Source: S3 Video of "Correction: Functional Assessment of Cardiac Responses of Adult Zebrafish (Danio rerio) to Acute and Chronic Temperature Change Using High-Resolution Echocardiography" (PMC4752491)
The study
The authors use high-resolution echocardiography to assess heart function in adult zebrafish and its responses to acute and chronic temperature change.

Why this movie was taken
It is a longitudinal axis B-mode view of a warm-acclimated (WA) zebrafish at 28 °C. One greyscale ultrasound panel (Vevo 2100, 48 MHz; study name WA_ZF_2); brightness shows echo strength, and there is no fluorescent marker. On-screen labels mark the ventricle, the atrium and the bulbus arteriosus; the labels and arrows stay fixed. The depth scale at right runs from 4.4 mm (top) to 7.9 mm (bottom). The bar below counts frames out of 100 and reads 1/2X, probably half-speed playback. No clock is printed and the real frame interval is not given. Strain, sex and anaesthesia are not stated in the text available.

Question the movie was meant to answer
What do the labelled heart structures look like in this view in a warm-acclimated fish at 28 °C, and how, if at all, do they move or change size over time?

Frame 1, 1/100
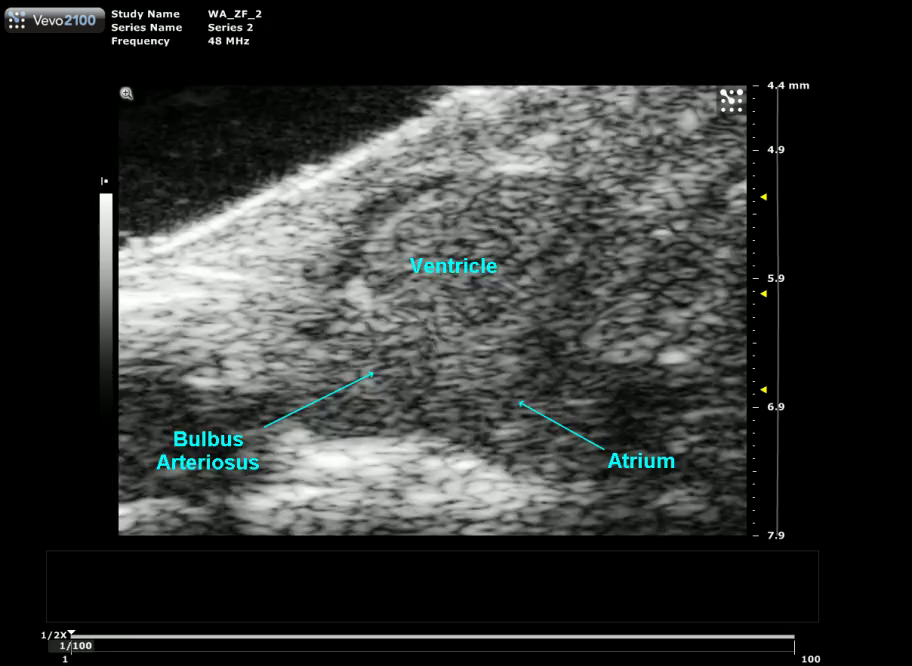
The adult zebrafish heart pumps blood in a single circuit: the atrium fills from the veins and pushes blood through an atrioventricular valve into the ventricle, which ejects it into the bulbus arteriosus toward the gills. The ventricle is known to be spongy, with a thin compact wall around trabecular muscle, so its blood lies largely among the trabeculae. The elastic bulbus swells with each ejection and recoils, smoothing flow into the delicate gill vessels. Temperature acts on this system through pacemaker rate and the speed of calcium cycling and cross-bridges; the study asks how acute change and acclimation alter the resulting pumping, and this fish shows the warm-acclimated state at 28 °C.

Here the ventricle lies closest to the sloping body wall, as a rounded, speckled mass partly edged by a darker rim, probably pericardial space. The bulbus and atrium sit deeper, toward opposite sides of its base, matching the inflow–outflow arrangement. Their lumens are not echo-free, plausibly because nucleated red cells scatter strongly at 48 MHz, so chamber borders are faint. One frame cannot assign systole or diastole; the opposing size changes of ventricle and atrium over coming frames should reveal the phase.

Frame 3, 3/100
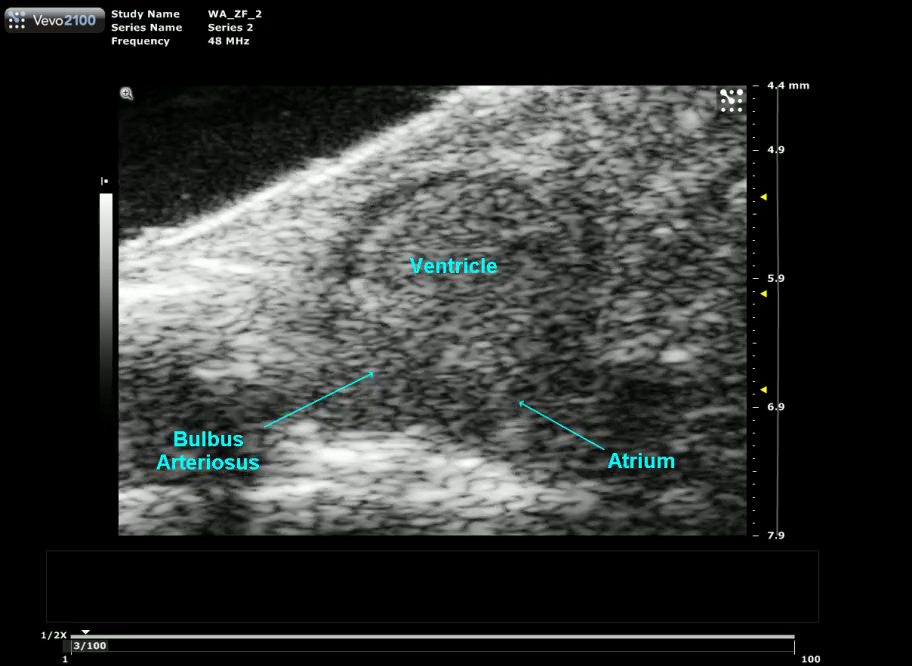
The ventricle is probably at the turn from contraction to filling. It is about as small at 2 as at 1, and by 3 its muscle edge on the flank toward the bulbus and body wall has begun to move outward, by only a few hundredths of a millimetre. The dark rim there starts to narrow, as expected if relaxing muscle takes up pericardial space. The opposite flank and the tissue beside it do not shift measurably. The speckle inside becomes more even, perhaps because blood is spreading the trabeculae apart, though motion and a changing scan plane also alter speckle.

The deep tissue beyond the bulbus moves much further than the ventricular edge, about 0.1 mm toward the heart. A shift that large outside the heart should not be read as a shrinking atrium or a change in the bulbus; its cause is open, and breathing or body movement is possible. In adult zebrafish, atrial contraction supplies most ventricular filling [PMC5278526], but neither the atrial nor the bulbar wall can be traced here. The body wall moves only slightly, so the ventricular change is not simply the whole fish shifting. If this is diastole, the edge should move further outward.

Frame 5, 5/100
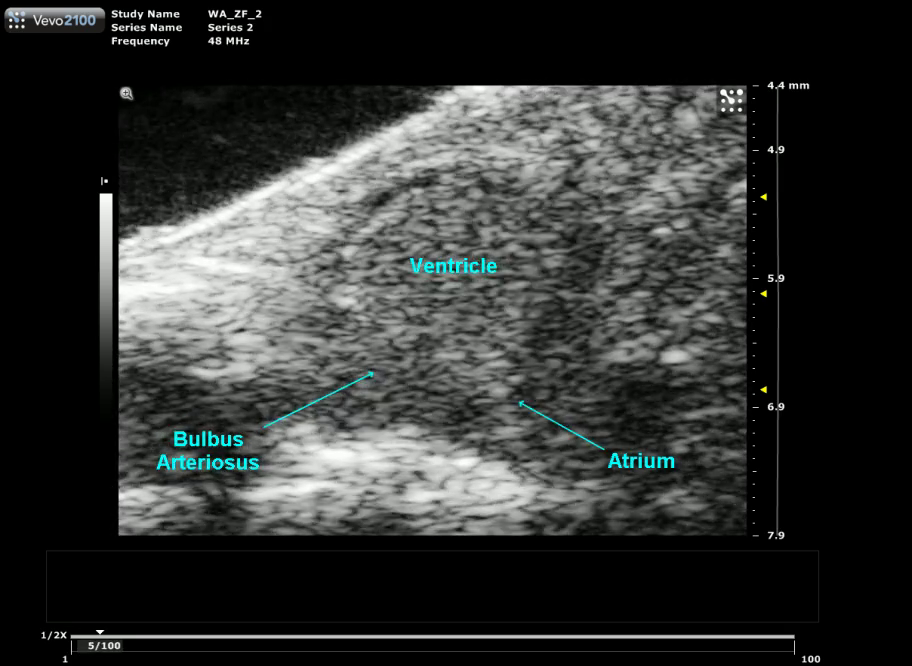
The ventricle continues to fill, mostly toward the bulbus and body wall and probably toward its own base. Its muscle edge facing the bulbus moves outward by nearly 0.1 mm from 3 to 5, and the dark rim there closes to a short arc under the body wall. Medium-bright speckle also spreads into the formerly darker region between the bulbus and atrium. With the body wall nearly still, the heart itself is moving; a relaxing ventricle taking in blood would push its base away from the wall in this way.

The opposite side does not expand: the dark strip between the ventricle and the neighbouring tissue keeps its place. It could be pericardial space or part of a blood-filled chamber. The one-sided movement suggests either that the muscle on that side is held by its neighbours or that swinging or rotation of the ventricle contributes. Neither atrial emptying nor bulbus expansion can be measured, so diastole remains the better guess, pending an inward return.

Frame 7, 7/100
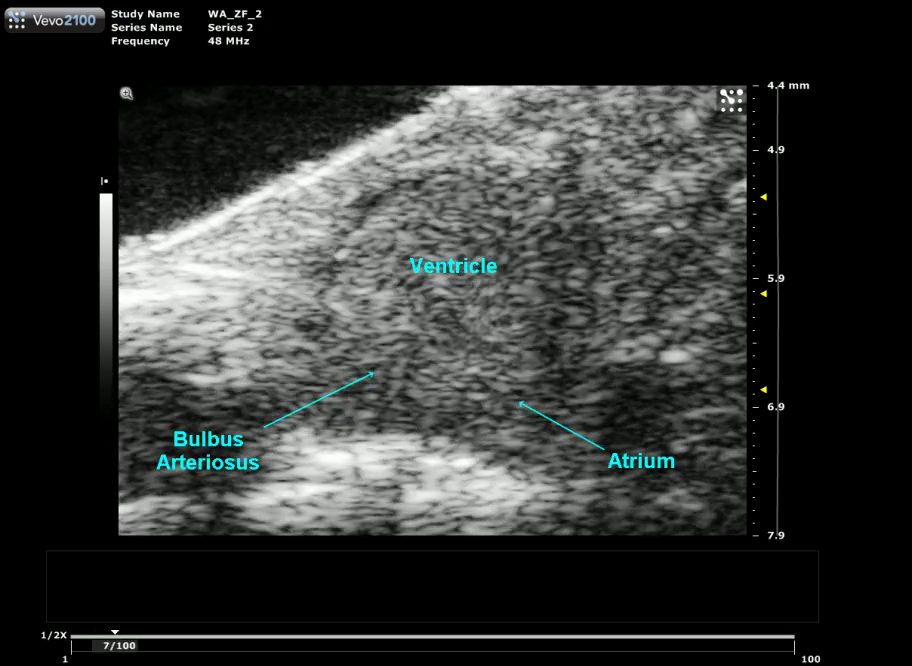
The ventricle is near its fullest and is probably receiving its last, atrially driven share of blood. Its muscle edge facing the bulbus and body wall is still slightly further out than at 5, about 0.14 mm beyond its smallest position at 2, and the dark rim is a narrow arc. Outward movement was fast from 3 to 5 and has slowed by 7, so contraction has not visibly begun. The body wall shifts far less than the muscle edge, although rotation through the scan plane could contribute.

At the base, on the atrial side, the coarse speckle breaks into fine, curved streaks, while the darker zone between the bulbus and atrium brightens. Blood entering from a contracting atrium, with the base drawn toward it, would produce both; so could fast tissue motion blending neighbouring lines, so the streaks do not show flow direction. Atrial contraction is known to dominate late filling in this species [PMC5278526].

The deep tissue beyond the bulbus has turned back, away from the heart, while the ventricle is still expanded. It therefore does not simply follow ventricular size. The bulbus does not visibly swell, and the atrial border cannot be traced. Inward movement of the muscle edge should come next.

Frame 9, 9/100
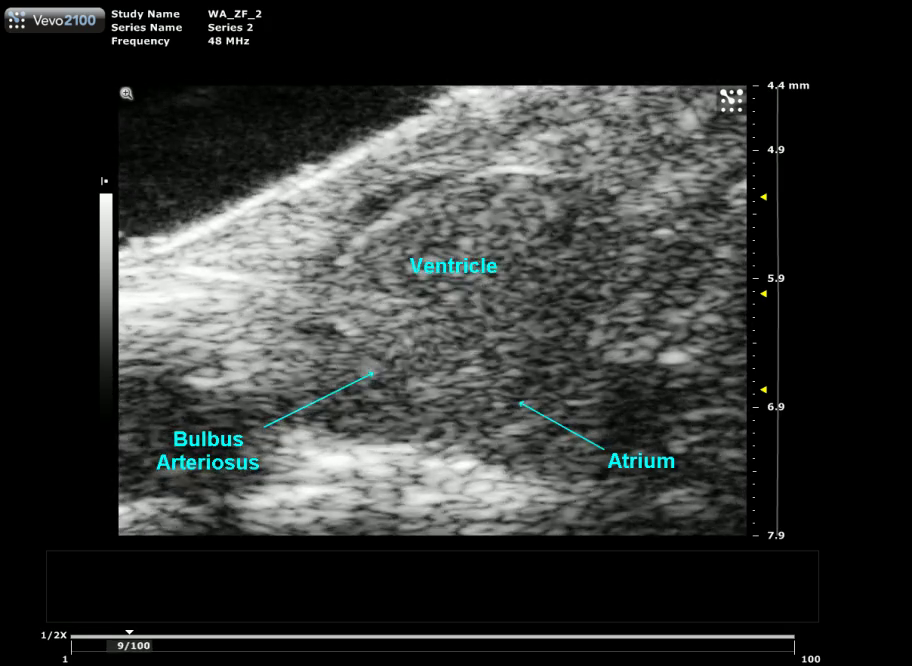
The ventricle has probably begun to contract and is still close to full size. Its edge facing the bulbus and body wall has moved inward by only about 0.02 mm since 7. It sharpens into a thin bright arc, with a dark crescent starting to open outside it, and a second bright line appears over the part nearest the body wall. These are plausibly the epicardial surface and the pericardium, becoming separate as the muscle tightens and draws in. A wall turned more squarely to the beam would also echo this crisply, so sharpness alone does not prove systole.

Fine curved streaks now lie more centrally in the base and closer to the bulbus, whereas at 7 they were on the atrial side. This order, atrial side when the ventricle is fullest and bulbus side as its edge starts inward, is what late filling followed by ejection would give, though moving tissue could also produce it. The zone between the bulbus and atrium is still brighter than at 5, so the base has probably not yet drawn back from the atrium. Neither bulbus expansion nor atrial refilling can be resolved. Further inward movement should follow.

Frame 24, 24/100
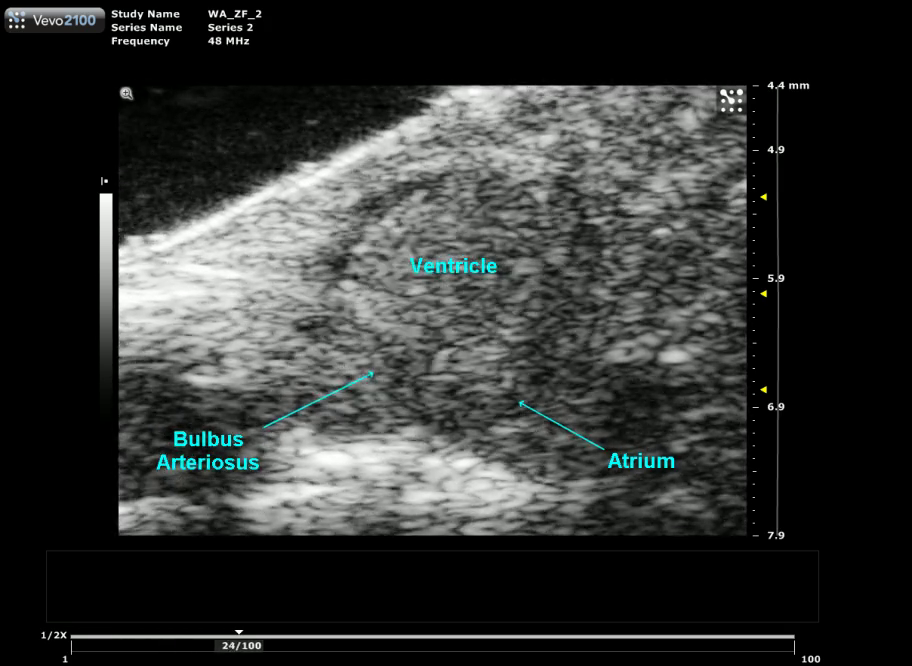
The ventricle completes one contraction, refills, contracts again and has just begun to relax at 24/100, with no sign of a lasting change in size. Its edge facing the bulbus draws inward from 9 to its smallest position at 12, swells outward by about 0.13 mm to 16–17, nearly closing the dark rim there, then draws in to a second smallest position at 22. One beat therefore takes about ten clock counts. By 24 the edge has moved partway out again, but the rim still runs further down the flank than at 9. The rim probably opens because shrinking muscle gives up space inside the pericardium. The main outward and inward strokes take about two counts each.

The base repeats its sequence: fine streaks lie on the atrial side at 17, when the ventricle is full, and centrally toward the bulbus at 20–21, during contraction. The zone between bulbus and atrium is lightest at 18 and darkest near the small states at 12 and 22, as if the base moves toward the atrium in late filling and draws back in systole. The darker patch beside the bulbus at 24 probably belongs to this cycle.

The deep tissue beyond the bulbus is nearest the heart at 12, with the ventricle small, and again at 19–20, when it is only starting to contract, so it keeps a different rhythm.

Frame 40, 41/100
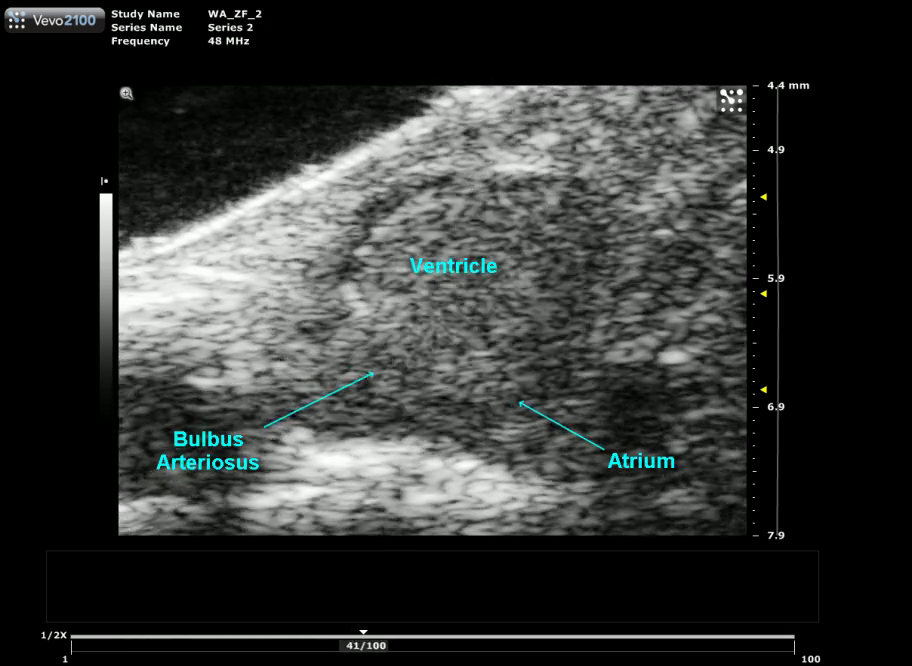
The ventricle goes on beating with a steady rhythm and no sign of lasting dilation or weakening. After 24 it is fullest near 27, smallest at 32 and fullest again near 38; at 41/100 it is almost fully contracted, with a broad dark crescent. The smallest states at 12, 22 and 32 are about ten counts apart; without the true frame interval, this cannot be turned into a heart rate.

Within the latest beat, the muscle edge moves outward mainly between 33 and 35, gains only a little more by 38, then draws inward over 39–41. The inward stroke is about as quick as the main outward one, and the beat holds its expanded state between them. Fine streaks appear first at the base near the atrium, around 27 and 37, while the darker region there gives way to brighter speckle, most so at 38. This might be atrial blood topping up the ventricle. At 29–31 and 40–41 streaks lie more centrally near the base during inward movement, possibly reflecting ejection, although tissue motion could produce both.

The deep tissue beyond the bulbus comes closest at 27 and 35, about eight counts apart, so its shorter cycle is not set by the ventricular beat. Bulbar swelling remains unresolved.

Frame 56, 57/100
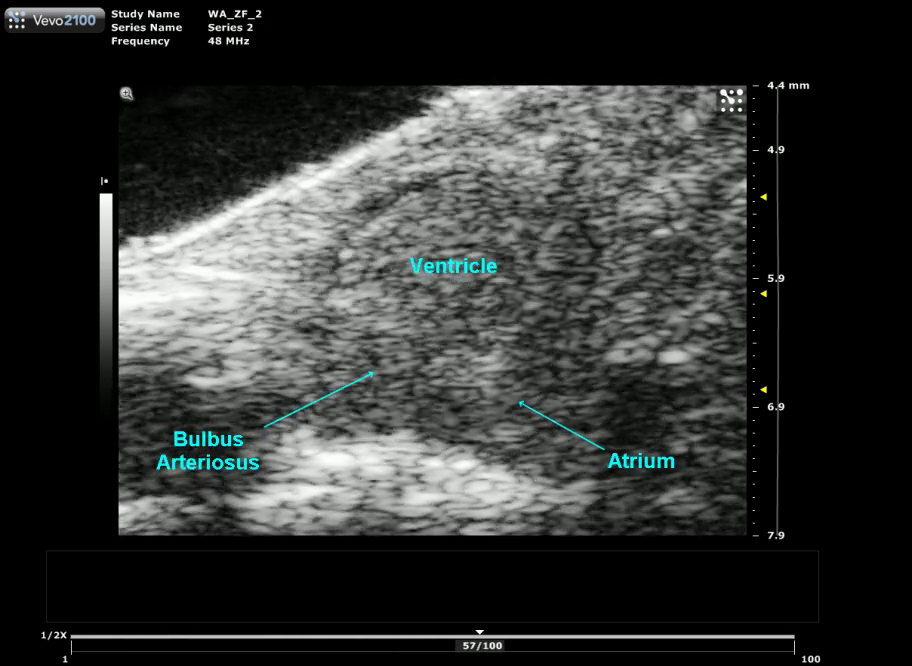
The ventricle has refilled almost completely at 57/100 and still beats with about the same excursion, so there is no sign of lasting dilation or failing contraction. Its muscle edge is smallest at 42–43 and fullest near 48, begins to move inward by 50, sharpens at 51 and reaches a contracted state at 53, with a broad pericardial crescent and a bright patch on the flank near the bulbus. From 54 it relaxes outward, and the rim thins to a narrow arc by 57 while the body wall barely moves. The bright patch shifts outward with the muscle and fades, probably because packed trabeculae spread or the wall turns from the beam.

The inward and outward strokes again take about two counts each. The smallest states at 32, 42–43 and 53 keep the ten-count beat, so the rhythm is regular to within a count.

Streaks lie beside the atrium at 47 and more centrally at 50–51, repeating the earlier order. Brighter speckle at the base beside the atrium, strongest around 49, could mark the base meeting an emptying atrium, but neither atrial emptying nor bulbar recoil can be traced. In these two beats the deep tissue happens to come closest near the small states (44 and 52), unlike in the preceding ones.

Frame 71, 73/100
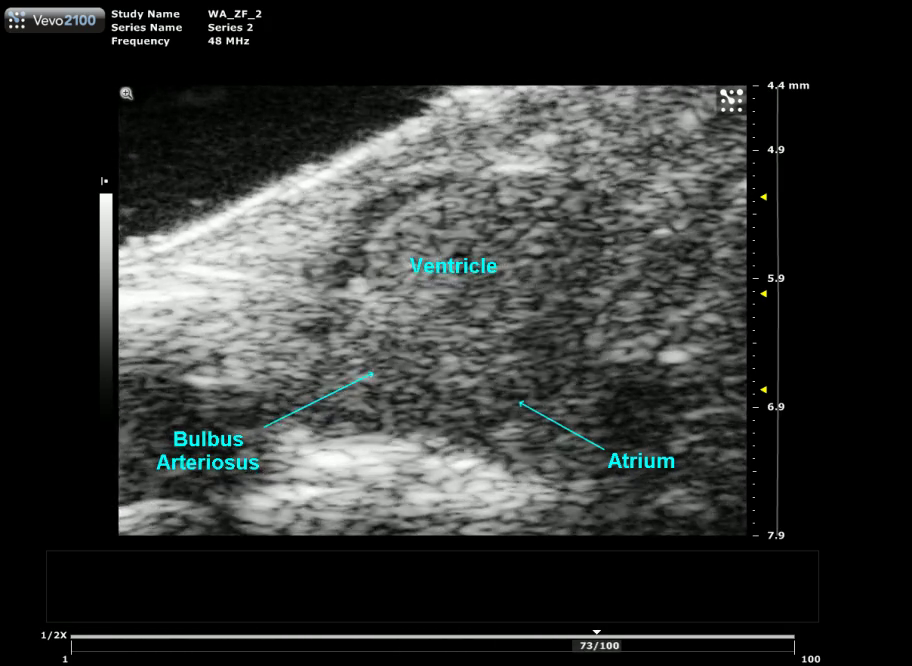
The ventricle keeps its regular filling-and-emptying excursion, with no sign of lasting dilation or weakening. From its full state at 57 it holds until about 59, draws in over 60–62, is smallest at 62–63, and relaxes outward by 65–66 as the pericardial crescent closes. It stays expanded to about 70, then draws inward. By 73 it is small again, with the broad crescent and the bright flank patch near the bulbus restored. The difference from 57 is therefore one of phase, and the beat from 62–63 to 73 again spans ten to eleven counts.

The order of events at the base also repeats. While the ventricle is expanded, the darker region beside the atrium gives way to fine streaks and brighter speckle around 58 and 68; at 60–61 and 71, during inward movement, streaks lie nearer the bulbus. This recurrence strengthens the guess of late atrial filling followed by ejection, although the base's own motion would repeat too. The deep tissue beyond the bulbus comes closest at 60 and 68, eight counts apart and both with the ventricle large, so it has drifted against the beat. A separate driver, perhaps gill ventilation, is likelier than the heart. Bulbar swelling and atrial size remain unresolved.

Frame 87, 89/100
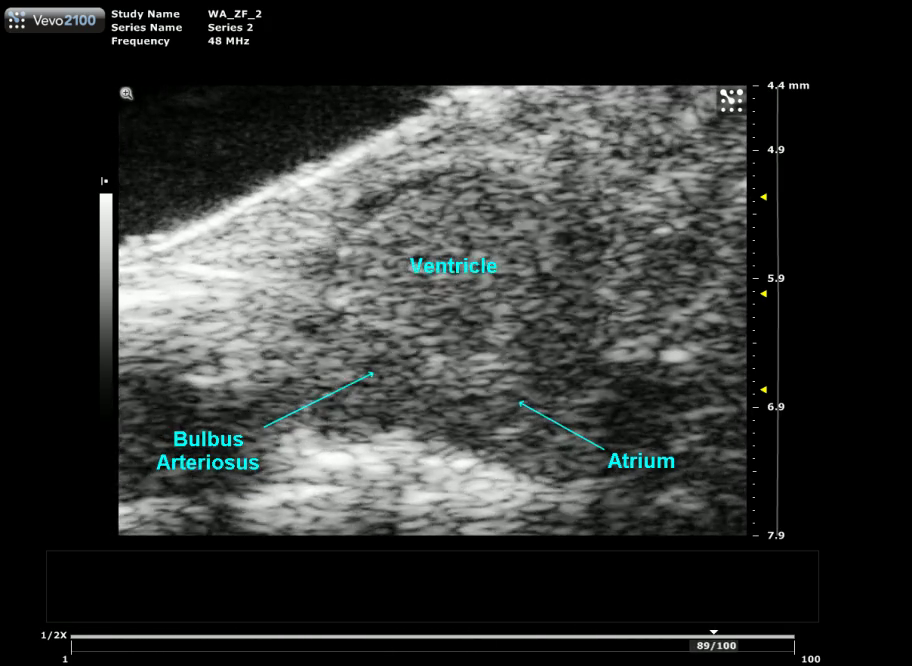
The ventricle is filling again at 89/100, and the same cycle of contraction and relaxation persists with no visible lasting change in size or excursion. Its edge draws inward from about 81, reaches a small, rounded state at 84–85, and relaxes outward from 86. By 89 the broad pericardial crescent seen at 73 has thinned to a narrow arc under the body wall, as at 57. The bright flank patch near the bulbus returns at 84–85, then fades as the ventricle expands. This repeated link to contraction fits trabeculae packing together, or the wall turning toward the beam, better than a permanent structure changing.

Fine streaks again cross the base at 82–83, during inward movement and before the smallest state. Their timing supports ejection toward the bulbus, though tissue motion remains an alternative. Neither bulbar swelling nor atrial emptying can be traced, so ventricular pumping is much better supported than the chamber-to-chamber handover of blood.

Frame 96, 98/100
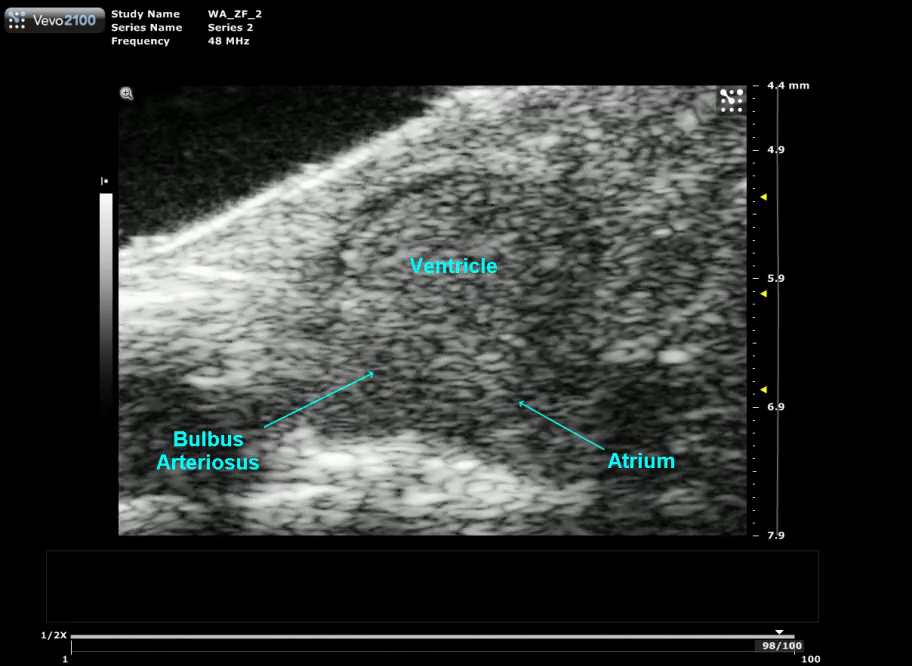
The ventricle completes another contraction and is already relaxing at 98/100. It is expanded to about 91 and its edge sharpens at 92, with a second bright line toward the body wall. It then draws inward through 93–94 and is smallest and rounded at 95–96, with the pericardial crescent open down the flank. From 97 it moves outward, and by 98 it is about halfway out: the crescent is narrowing and the flank patch near the bulbus is fading. The crisp edge again precedes the smallest state, as at 9 and 51, so it probably marks contraction under way rather than its end.

Fine streaks cross the base at 93, during inward movement, which again fits ejection without proving it. Ten smallest states, from 1–2 to 95–96, lie about 10.4 counts apart on average, with individual beats between about 9.5 and 11, so the rhythm is regular to within about a count; the lack of a true frame interval rules out a rate. The deep tissue beyond the bulbus comes closest at 85, with the ventricle small, and again at 92–93, when it has only begun to contract, so the two rhythms stay separate. Across the clip the ventricle pumps with a similar excursion, while atrial and bulbar size changes stay unresolved.

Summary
The zebrafish ventricle receives blood from the atrium, contracts, and ejects it into the elastic bulbus on its way to the gills. In this fish the ventricle repeats that filling and emptying throughout, with no visible dilation or weakening. Its edge facing the bulbus and body wall travels about 0.11–0.14 mm in each beat. When the ventricle is small, a broad dark crescent, probably pericardial space, opens along that flank (1–2, 12, 22, 32, 42–43, 53, 62–63, 73, 84–85, 95–96/100). When it is full, the crescent nearly closes (about 7, 16–17, 27, 38, 48, 57, 68, 79–80, 89). The opposite flank hardly moves. These beats are regular, about 10.4 counts apart on average and varying by about a count. The main outward and inward strokes are similarly quick, with a longer full state between them.

The deep tissue beyond the bulbus keeps a second, separate rhythm: twelve cycles, each about eight counts. The two rhythms drift past each other, so the deep tissue cannot be used to count heartbeats. No heart rate follows without a frame interval.

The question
The movie answers this partly. The ventricle is a rounded, speckled mass near the body wall, with faint borders, probably because muscle and blood scatter sound similarly. It clearly cycles, as timed above, and is relaxing again at 98. Some of this motion may be rotation through the scan plane. The atrium and bulbus lie deeper, on opposite sides of the ventricular base, and their walls cannot be traced, so their sizes stay unmeasured. There is one indirect sign of an atrial cycle: the dark zone between the bulbus and atrium brightens once per beat at the end of ventricular filling and is dark again by the time the ventricle is small, as if the base moves toward an emptying atrium and draws back while it refills. Without a comparison fish or temperature, the movie shows nothing about the effect of warm acclimation.

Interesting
The deep tissue beyond the bulbus moves by about 0.1 mm per eight-count cycle. It is near the heart in some ventricular small states (12, 53, 84) and away in others (32, 73), so bulbar swelling or recoil of the heart does not drive it. The movement is strongest toward the bulbus side and weak behind the heart, and the body wall shares it slightly. Gill ventilation is the likeliest source, since the heart lies just behind the gills [PMC5278526] and restrained adult zebrafish ventilated at 1–6 Hz with heart rates of 1–4 beats per second [PMC9587047]. That is a guess; simultaneous ECG and opercular recording would test it.

Fine streaks appear at the base near the atrium when the ventricle is nearly full (7, 17, 27, 37, 47, 58, 68), then two to four counts later more centrally or toward the bulbus as it contracts (9–10, 20–21, 29–31, 40–41, 50–51, 60–61, 71, 82–83, 93). The order is secure; late atrial filling followed by ejection is the likely meaning, and fits the known dominance of atrial contraction in filling [PMC5278526]. Tissue motion could still produce it; pulsed Doppler at both valves would decide.

A bright patch on the bulbus-side flank is strongest in small states and dimmest around full expansion and the start of contraction, and it travels outward with the muscle. It could be packed trabeculae, tissue at the ventricle–bulbus junction, or wall turning toward the beam. Recurrence is secure, identity is not; speckle tracking in two planes plus matched histology could identify it.

